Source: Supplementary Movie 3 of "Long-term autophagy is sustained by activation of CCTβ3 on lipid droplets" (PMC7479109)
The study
The authors starve cultured mammalian cells, mostly mouse embryo fibroblasts (MEFs), to induce autophagy, and ask where the phospholipid for autophagic membranes comes from. They focus on CCTβ3, an isoform of the rate-limiting enzyme of phosphatidylcholine synthesis, and on lipid droplets.

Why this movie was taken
It is live fluorescence imaging of starved MEFs overexpressing CCTβ3, a companion to a movie of MEFs without the overexpression. Green should be GFP-LC3, which marks isolation membranes and autophagosomes; magenta should be lipid droplets. The colours are inferred from the companion movie, and the droplet dye is not stated for this file. It is a single small field, 32 frames. The methods say live images were taken every 30 s; if each frame is one time point, this covers about 15 min. The starvation time for this movie is not given in the available text. No clock or scale bar is seen in the first and last frames; the supplement mentions a 2 µm bar, probably for the matching figure.

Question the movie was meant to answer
How do the GFP-LC3 signals behave over time, and how are they positioned relative to the lipid droplets?

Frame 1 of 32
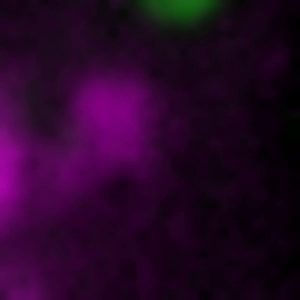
A starved fibroblast makes autophagosomes to recycle its own cytoplasm: a cup-shaped isolation membrane grows, closes around cargo and later fuses with lysosomes. LC3 becomes coupled to phosphatidylethanolamine in that membrane, so GFP-LC3 gathers into puncta over a faint cytosolic pool. Growth demands much phospholipid, largely phosphatidylcholine, whose synthesis is limited by CCT. Lipid droplets, a triglyceride and sterol-ester core under a phospholipid monolayer, can supply fatty acids and, in other cells, bind CCT enzymes on their surface. With CCTβ3 overexpressed here, the movie asks where LC3 membranes appear, how long they last and whether they stay beside droplets.

At this moment the cell already holds one LC3-rich structure, cut off by the field edge, so autophagy has probably begun; whether it is an open isolation membrane or a closed autophagosome cannot be resolved. A droplet, or a tight cluster of them, lies inside the field, with a stronger one at the margin and weaker lipid signal between, perhaps out-of-focus droplets or dye in other membranes. The central droplet carries no distinct LC3 punctum, and a dark gap separates it from the LC3 structure. One frame cannot show whether they have met or will meet.

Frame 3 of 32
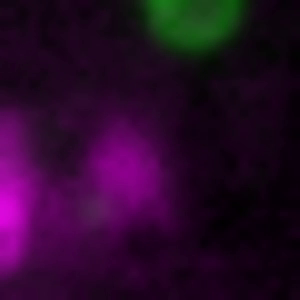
A faint GFP-LC3 spot is emerging beside the central lipid droplet, on the side facing the marginal droplet. It was barely a hint at the start, then became clearer over two successive frames while travelling with the droplet, so it may be an isolation membrane beginning to recruit lipidated LC3. It is still close to background, and a structure rising into focus would look the same.

The larger LC3 structure now shows a brighter rim around a dimmer interior, as expected if LC3 sits on a membrane enclosing cytoplasm. That favours an autophagosome or a late cup over a solid aggregate, but part of it remains outside the field, so closure cannot be judged.

The LC3 structure and both droplets moved the same general way within about a minute, so part of the motion is shared drift of the cytoplasm, cell or stage. The central droplet went about twice as far as the large LC3 structure, however, so it also moved on its own and the gap between them clearly widened.

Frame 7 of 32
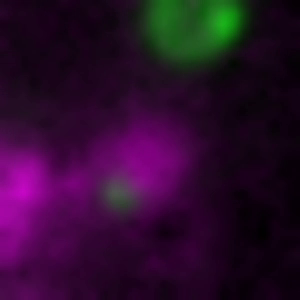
The small isolation membrane candidate beside the central droplet is gaining GFP-LC3. Its spot strengthened steadily over about two minutes, as expected if lipidated LC3 keeps loading onto a growing membrane. The central droplet did not brighten with it, so a simple focus change is less likely, though not excluded.

The spot also kept nearly the same place at the droplet's edge while the droplet moved away from the large LC3 structure and then back. The large structure did not follow that reversal but moved slowly inward, so stage drift alone cannot explain their joint movement. A physical tether is plausible, though shared local cytoplasmic flow could do the same, and direct contact or lipid transfer cannot be resolved.

The large structure keeps its LC3 rim. A bright patch appeared briefly on one flank, vanished, then another appeared on the opposite flank and persisted into the next frame. These may be small LC3 vesicles passing or docking, or uneven LC3 within a turning membrane.

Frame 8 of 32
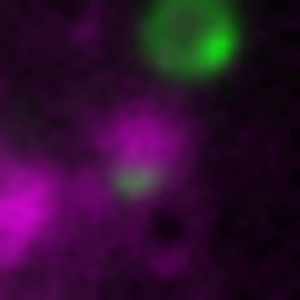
The small isolation membrane candidate is still loading GFP-LC3, and it now looks like a short band lying along the central droplet's edge rather than a round dot. A membrane sheet extending over the droplet and seen side-on would look like this, but so would a turning cup, two close puncta or movement during the exposure.

The band also shifted part-way around the droplet, from the side facing the marginal droplet to the side opposite the large LC3 structure. It therefore stays with the droplet without being fixed to one site, so any tether must allow sliding, or the droplet itself rolled.

The large structure moved further into view and shows LC3 around most of a dimmer core, strengthening the autophagosome or late-cup reading. Its bright patch has persisted, intensified and travelled with the rim, which favours a docked vesicle or LC3-rich domain over one passing by. The structure and central droplet approached each other while the marginal droplet moved oppositely, so this is not shared drift; they remain separated.

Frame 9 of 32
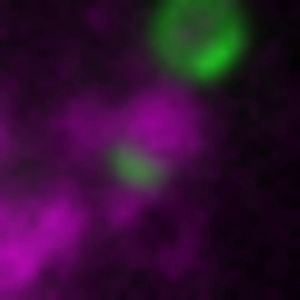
The isolation membrane candidate is still gaining GFP-LC3, and its band is now longer and stronger than half a minute ago, consistent with a membrane that is extending and taking up more lipidated LC3. As the central droplet moved toward the large LC3 structure, the band followed less far but tilted to stay roughly parallel to the droplet's edge. That alignment favours a sheet or cup lying against the droplet over two chance puncta, though a turning cup or a focus shift could also lengthen it, and contact or lipid transfer remains unresolved.

On the large structure, the LC3-rich patch spread from a compact spot into an arc and shifted along the rim. This fits a domain within the membrane, or a docked vesicle flattening, better than a separate vesicle. Its gap to the droplet has nearly closed, but this may be only overlap of blur. The marginal lipid signal now shows two lobes, so it is probably a droplet cluster rearranging.

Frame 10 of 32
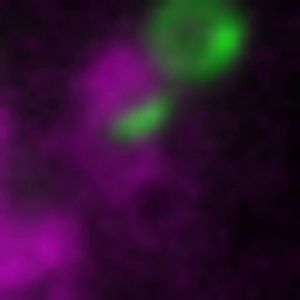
The isolation membrane candidate appears to be riding with the central droplet as the two turn together. In one step the droplet moved away from its former site to the near flank of the large LC3 structure, and the band followed, swinging about 60° around the droplet and tilting by a similar angle so that it still lies along the droplet's edge. Two unrelated objects would rarely keep that geometry, so a tether or adhesion is now more likely, whether the droplet rolled or the membrane slid. The weaker lipid signal left behind means a droplet cluster could also have rearranged.

The band is brighter and slightly longer and slimmer, consistent with continued LC3 loading on a sheet or cup seen edge-on; turning or sharper focus could contribute.

The large structure barely moved, yet its LC3-rich patch travelled along the rim and became compact again. That weakens the idea of a docked vesicle flattening and suggests a mobile domain or a rotating structure. One end of the band now points at this structure, but no fusion is visible.

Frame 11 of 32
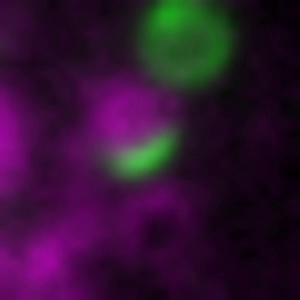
The isolation membrane candidate now looks like a shallow cup lying against the central droplet. Its straight band has become a longer, stronger GFP-LC3 crescent whose hollow side faces the droplet. This fits a sheet that is extending, loading LC3 and bending, perhaps along the droplet's surface. A pre-existing cup turning into profile would look similar. The cup could be starting to enclose droplet material (lipophagy) or growing beside the droplet as a lipid source; the frames cannot distinguish these.

The droplet and crescent moved together by a similar distance, keeping their relative side and tilt, while the large LC3 structure shifted only slightly and in a different direction. That strengthens the case for attachment over shared drift. The crescent's end drew away from the large structure, so its earlier pointing there was probably incidental.

The large structure's LC3-rich patch now lies about a third of the way round the rim from where it was half a minute ago. Rapid rotation, a mobile domain or a different patch could explain this.

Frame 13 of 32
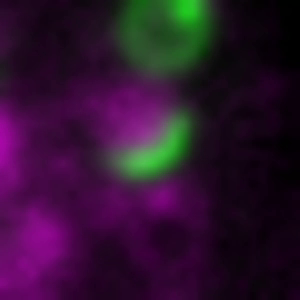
The isolation membrane is lengthening and bending around the central droplet, and it now looks like a clear cup in profile. Its GFP-LC3 crescent is about a fifth longer than a minute ago and carries about half as much LC3 again: it first stretched into a longer, fairly shallow arc, then curved more deeply. Most of the gain is at the end nearer the large LC3 structure, where the tip has climbed the droplet's flank, while the other tip stayed about level. This suggests uneven edge growth with continued LC3 loading, although a cup turning into view could add apparent length.

The droplet still fills the hollow, which keeps both engulfment and lipid supply possible. Its lipid signal has barely changed, so there is no sign of the droplet being consumed. A small lipid spot on the membrane's outer face has sharpened and may be a second droplet.

The large structure shifted along with the droplet and kept about the same distance from it, so all three may be loosely associated, but nothing suggests fusion with the cup. Its LC3 patch switched sides again, consistent with tumbling or a mobile domain.

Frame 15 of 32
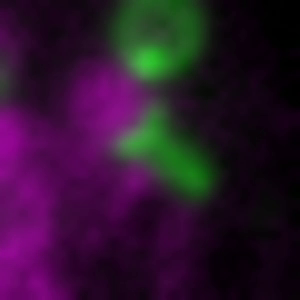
The isolation membrane has abruptly lost its simple cup profile and now looks forked: two short GFP-LC3 arms still cradle the central droplet, while a long, thick arm projects away from it. The change began as a thickening at the cup's outer bend, and most of the projection appeared within the next 30 seconds. That is faster than the earlier lengthening, and in that step the peak LC3 fell while the total hardly rose, so existing membrane being pulled or folded outward seems likelier than new growth alone. A sheet turning obliquely could look the same; a second LC3 membrane arriving from another plane should have added signal, so it is less likely.

The droplet moved away from the projecting arm while the short arms stayed at its edge, which supports local attachment. Opposing forces, perhaps from motors or ER contacts, might then stretch the membrane. The droplet's lipid signal is unchanged, so the reshaping comes with no visible loss of lipid.

The large structure's LC3 patch moved to the part outside the field, then reappeared on the side facing the droplet and cup. Their blurred edges now nearly meet the tip of one short arm, but a dimmer gap remains and fusion is not evident.

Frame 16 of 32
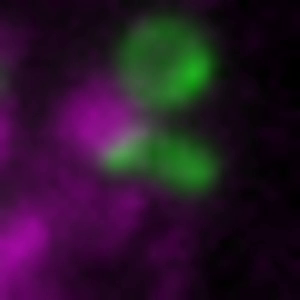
The isolation membrane is resolving into two parts: a short GFP-LC3 band that stays with the central droplet and a thicker lobe on the side away from it. The arm that climbed the droplet's flank has largely faded, while the outward projection has shortened and broadened. That weakens my idea of sustained outward pulling. A stretched sheet relaxing, a cup turning, or a second LC3 membrane lying beside the first fits better. The slightly dimmer waist could mark a join, a fold or the start of separation, but the parts remain connected at this resolution.

The droplet and band shifted together while the lobe's far end moved slightly the opposite way, so attachment seems local to the band.

The large structure has moved wholly into view, with a round outline and LC3 around its entire perimeter. This favours an autophagosome over a late cup, although an opening above or below the focal plane would be missed. Its LC3-rich patch has again moved along the rim, and it is now close to the droplet and lobe without visible fusion.

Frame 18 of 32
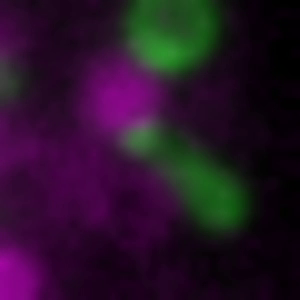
The LC3 membrane beside the central droplet is being drawn out: its near end stays at the droplet while its far lobe moves away. The distance from near band to far lobe grew by about 40% in a minute, faster in the second half. Droplet and band moved together with nearly unchanged spacing while the lobe travelled roughly at right angles to them, so the two ends are parting and my earlier doubt about outward pulling now looks too strong. The peak GFP-LC3 fell by about a quarter but the total only by about a tenth, which fits existing membrane stretching or unfolding better than rapid new loading. The rim of the likely autophagosome kept its brightness, so bleaching is an unlikely cause; a focus change could contribute. Motors or cytoplasmic flow might pull the lobe. The dim stretch between the ends still leaves open two adjoining LC3 membranes moving apart; no clean break is visible.

The likely autophagosome and droplet stayed about equally close as they shifted, so they may also be loosely attached. Its LC3 patch crossed the rim, then broadened on the side facing the droplet, without visible fusion. A faint LC3 signal at the opposite margin became clearer, perhaps another structure arriving.

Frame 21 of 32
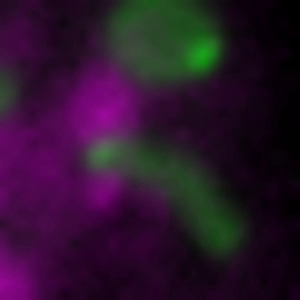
The LC3 membrane is still being drawn out from the central droplet, and it now looks like one long, bent sheet or tubule. Its end-to-end distance grew by a further fifth or so in roughly 90 seconds: first the far end moved away, then the near end shifted with the droplet while the far end stayed almost still. The near end also slid slightly around the droplet, keeping its spacing. The far lobe dimmed to the level of the waist, so GFP-LC3 is now nearly even along the length except at a brighter near end, and two membranes moving apart, which I had left open, now seems less likely. Total LC3 hardly changed, which still fits stretching or unfolding, and the late bend suggests a flexible membrane held at both ends. In other mammalian cells, LC3-positive fingers attached to recycling endosomes were reported as autophagosome precursors [PMC11135841]; no endosome marker here can test that.

Lipid signal appeared on the other side of the near end and changed shape, perhaps a small droplet or dye-bearing ER; transfer cannot be judged.

The likely autophagosome became broader and more evenly filled, probably from flattening or a shifted focal plane, while its LC3 patch crossed the rim and became compact. No fusion is visible.

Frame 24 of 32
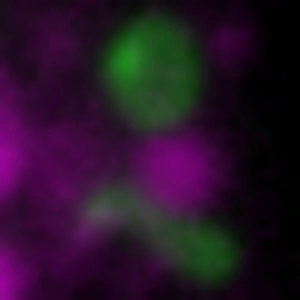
The LC3 membrane stops being drawn out and begins to shorten while its contact with the central droplet changes. It stayed long for a minute, bending less and swinging until nearly straight, with its near end still beside the droplet. In the last 30 seconds it shortened only slightly, by under a tenth, its middle dimmed a little, and its far end swelled into a rounder lobe. A flexible sheet or tubule losing tension, with membrane collecting at one end, would do this; a turning cup would look similar.

In that step the droplet shifted from the near end to the membrane's middle, close to the lobe. My picture of the near end as a lasting anchor now looks wrong: contact can slide or be remade, assuming this is the same droplet after such a large jump. Its lipid signal is also about a tenth dimmer than before, so a change of depth or a different droplet is possible.

The likely autophagosome stayed at a similar distance from the droplet as the droplet swung about 60° around it, then became oval with its narrower end toward it. This strengthens loose attachment. Its LC3 patch crossed the rim abruptly, but no fusion is visible.

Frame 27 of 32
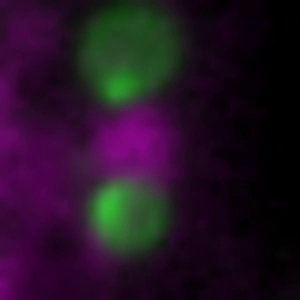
The isolation membrane appears to round up into a nearly closed autophagosome beside the central droplet. It first shortened and thickened, then within about 30 seconds the long profile became a compact ball, which then grew rounder, with GFP-LC3 around a dimmer core. Its diameter is about half the sheet's length a minute and a half earlier, as expected if a flat disc curls into a sphere without gaining area. In models of autophagosome formation, the energy cost of a long open edge favours such rapid curling. A cup turning to face us could look similar, and sealing cannot be seen.

The LC3-rich patch on one side may be gathered membrane or an unclosed rim. The droplet stayed outside, so engulfment of this droplet now looks unlikely; lipid supply remains possible.

The larger autophagosome's patch crossed its face to the droplet side, favouring rotation or a mobile surface domain. Both autophagosomes now flank the droplet and shifted with it, consistent with loose attachment.

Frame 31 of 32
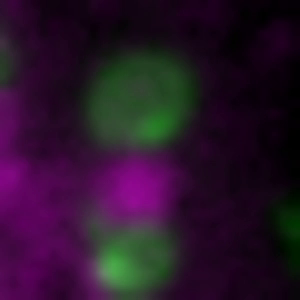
The new autophagosome keeps its round form for two minutes, as expected of a membrane that has closed or nearly closed. Its LC3-rich patch broadened, became compact again, then moved to the side away from the droplet, yet the outline never returned to a long band or open cup. A disc or shallow cup turned toward us should have shown its profile if it tumbled, so a roughly spherical shell is now more likely; a small pore would still be missed.

Both autophagosomes still flank the droplet as the row moves together with nearly unchanged spacing. Nearby lipid signal shifts similarly, so this movement alone is weak evidence of attachment, but it shows the arrangement persisting. The larger one's patch jumped to its far side, lingered there, then returned toward the droplet, so neither patch looks like a fixed contact site.

A faint LC3 spot at the droplet's flank strengthened, roughly doubling, and came to adjoin the new autophagosome. It may be another small isolation membrane starting on the same droplet, a vesicle or a membrane remnant, and blur from the bright neighbour adds to its late gain. Other LC3 structures enter at the margins. Neither autophagosome loses its LC3 signal abruptly, and no fusion is visible.

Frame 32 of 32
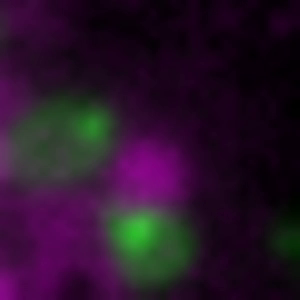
The larger autophagosome swings about 70° around the central droplet in one step while keeping nearly the same distance, so the row of three bends into an angle. The droplet and new autophagosome move together a much shorter way, in another direction. Shared drift cannot explain this, which makes loose, pivoting attachment to the droplet more likely than in my last note, though crowding or local flow could also hold the three together. The larger one's LC3-rich patch turns by a similar angle and stays roughly droplet-facing, as if the organelle rolled along the droplet.

The new autophagosome stays compact but becomes pear-shaped: its LC3-rich side tapers into a short point where the faint LC3 signal lay, beside the droplet and toward the larger autophagosome. That signal is no longer separate and may have joined it, or may simply be overlapped by its blur.

The movie ends with both LC3 structures persisting beside the droplet, which fits local lipid supply. It does not show lipid transfer, lysosomal fusion or what CCTβ3 contributes.

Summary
Starved fibroblasts build LC3-decorated isolation membranes that enclose cytoplasm for degradation, and this growth needs phospholipid. Assuming 30 s per frame, one large LC3 structure was present from the start and by about 7.5 min looked like an autophagosome, with LC3 around its perimeter. A second, fainter LC3 spot emerged beside the central lipid droplet at about 1 min, strengthened into a band by 4 min, and became a crescent cupping the droplet by 5–6 min. From 7 to 10 min it forked, then drew out into a long, bent sheet or tubule. Its length grew by about 70% while its total LC3 fell slightly, so stretching or unfolding is likelier than rapid growth; the other structure's total LC3 stayed steady, which argues against bleaching. It began to shorten at about 11.5 min and by 13 min had rounded into a ball with a dimmer core, probably a closed or nearly closed autophagosome, leaving the droplet outside. At 15.5 min both LC3 structures still flanked the droplet. Turning or focus changes could explain some of these shapes; no lysosomal fusion was visible.

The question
The movie answers partly. The LC3 signals persist for minutes while changing shape: one appears and strengthens (frames 3–9), curves (11–13), elongates (15–21), then rounds up (24–27) and persists (31–32). It stays beside the droplet almost throughout, although the contact slides, and the large structure stays close to the droplet from about 4 min on (frames 9–32). Their joint and pivoting movements favour loose attachment over shared drift. The droplet's identity is uncertain across one large jump (frame 24), and blur hides true contact. The droplet's signal shows no lasting loss, so consumption is not seen. One field cannot establish how common this is. In two other live movies of the study, LC3 bands beside droplets also become round bodies, so the sequence is not peculiar to this field; their conditions are not stated in the material available here. Lipid transfer and the contribution of CCTβ3 remain untested, since they need dedicated probes and counts across matched cells.

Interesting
Rapid rounding after stretching: the long membrane lost over a third of its length in one 30 s step near 12.5 min and by 13 min was a ball about half as wide as its length at 11.5 min, matching a flat disc curling into a sphere of equal area. In one model, rim energy makes a sheet above a critical size unstable so that it closes [PMC3299685]. Moderate confidence, because a turning cup could mimic it. Fast volumetric imaging, correlative electron microscopy and a closure assay would test it.

Roaming LC3-rich patch: on the large autophagosome the patch repeatedly changed position, so it is probably not a fixed droplet contact. It could be a mobile membrane domain, a docked vesicle or a sign of tumbling. Movement is clear, cause uncertain. Photobleaching the patch and co-imaging ATG9 or ER markers in three dimensions could separate these.

Pivoting and sliding contact: the large autophagosome swung about 70° around the droplet at the end with little change in distance, and the pair turned by about 60° near 11.5 min, suggesting a flexible tether, perhaps through ER. Moderate to low confidence, since these were single steps and the droplet's identity is uncertain in the earlier one. Contact-site reporters, ER imaging and microtubule disruption could test it.

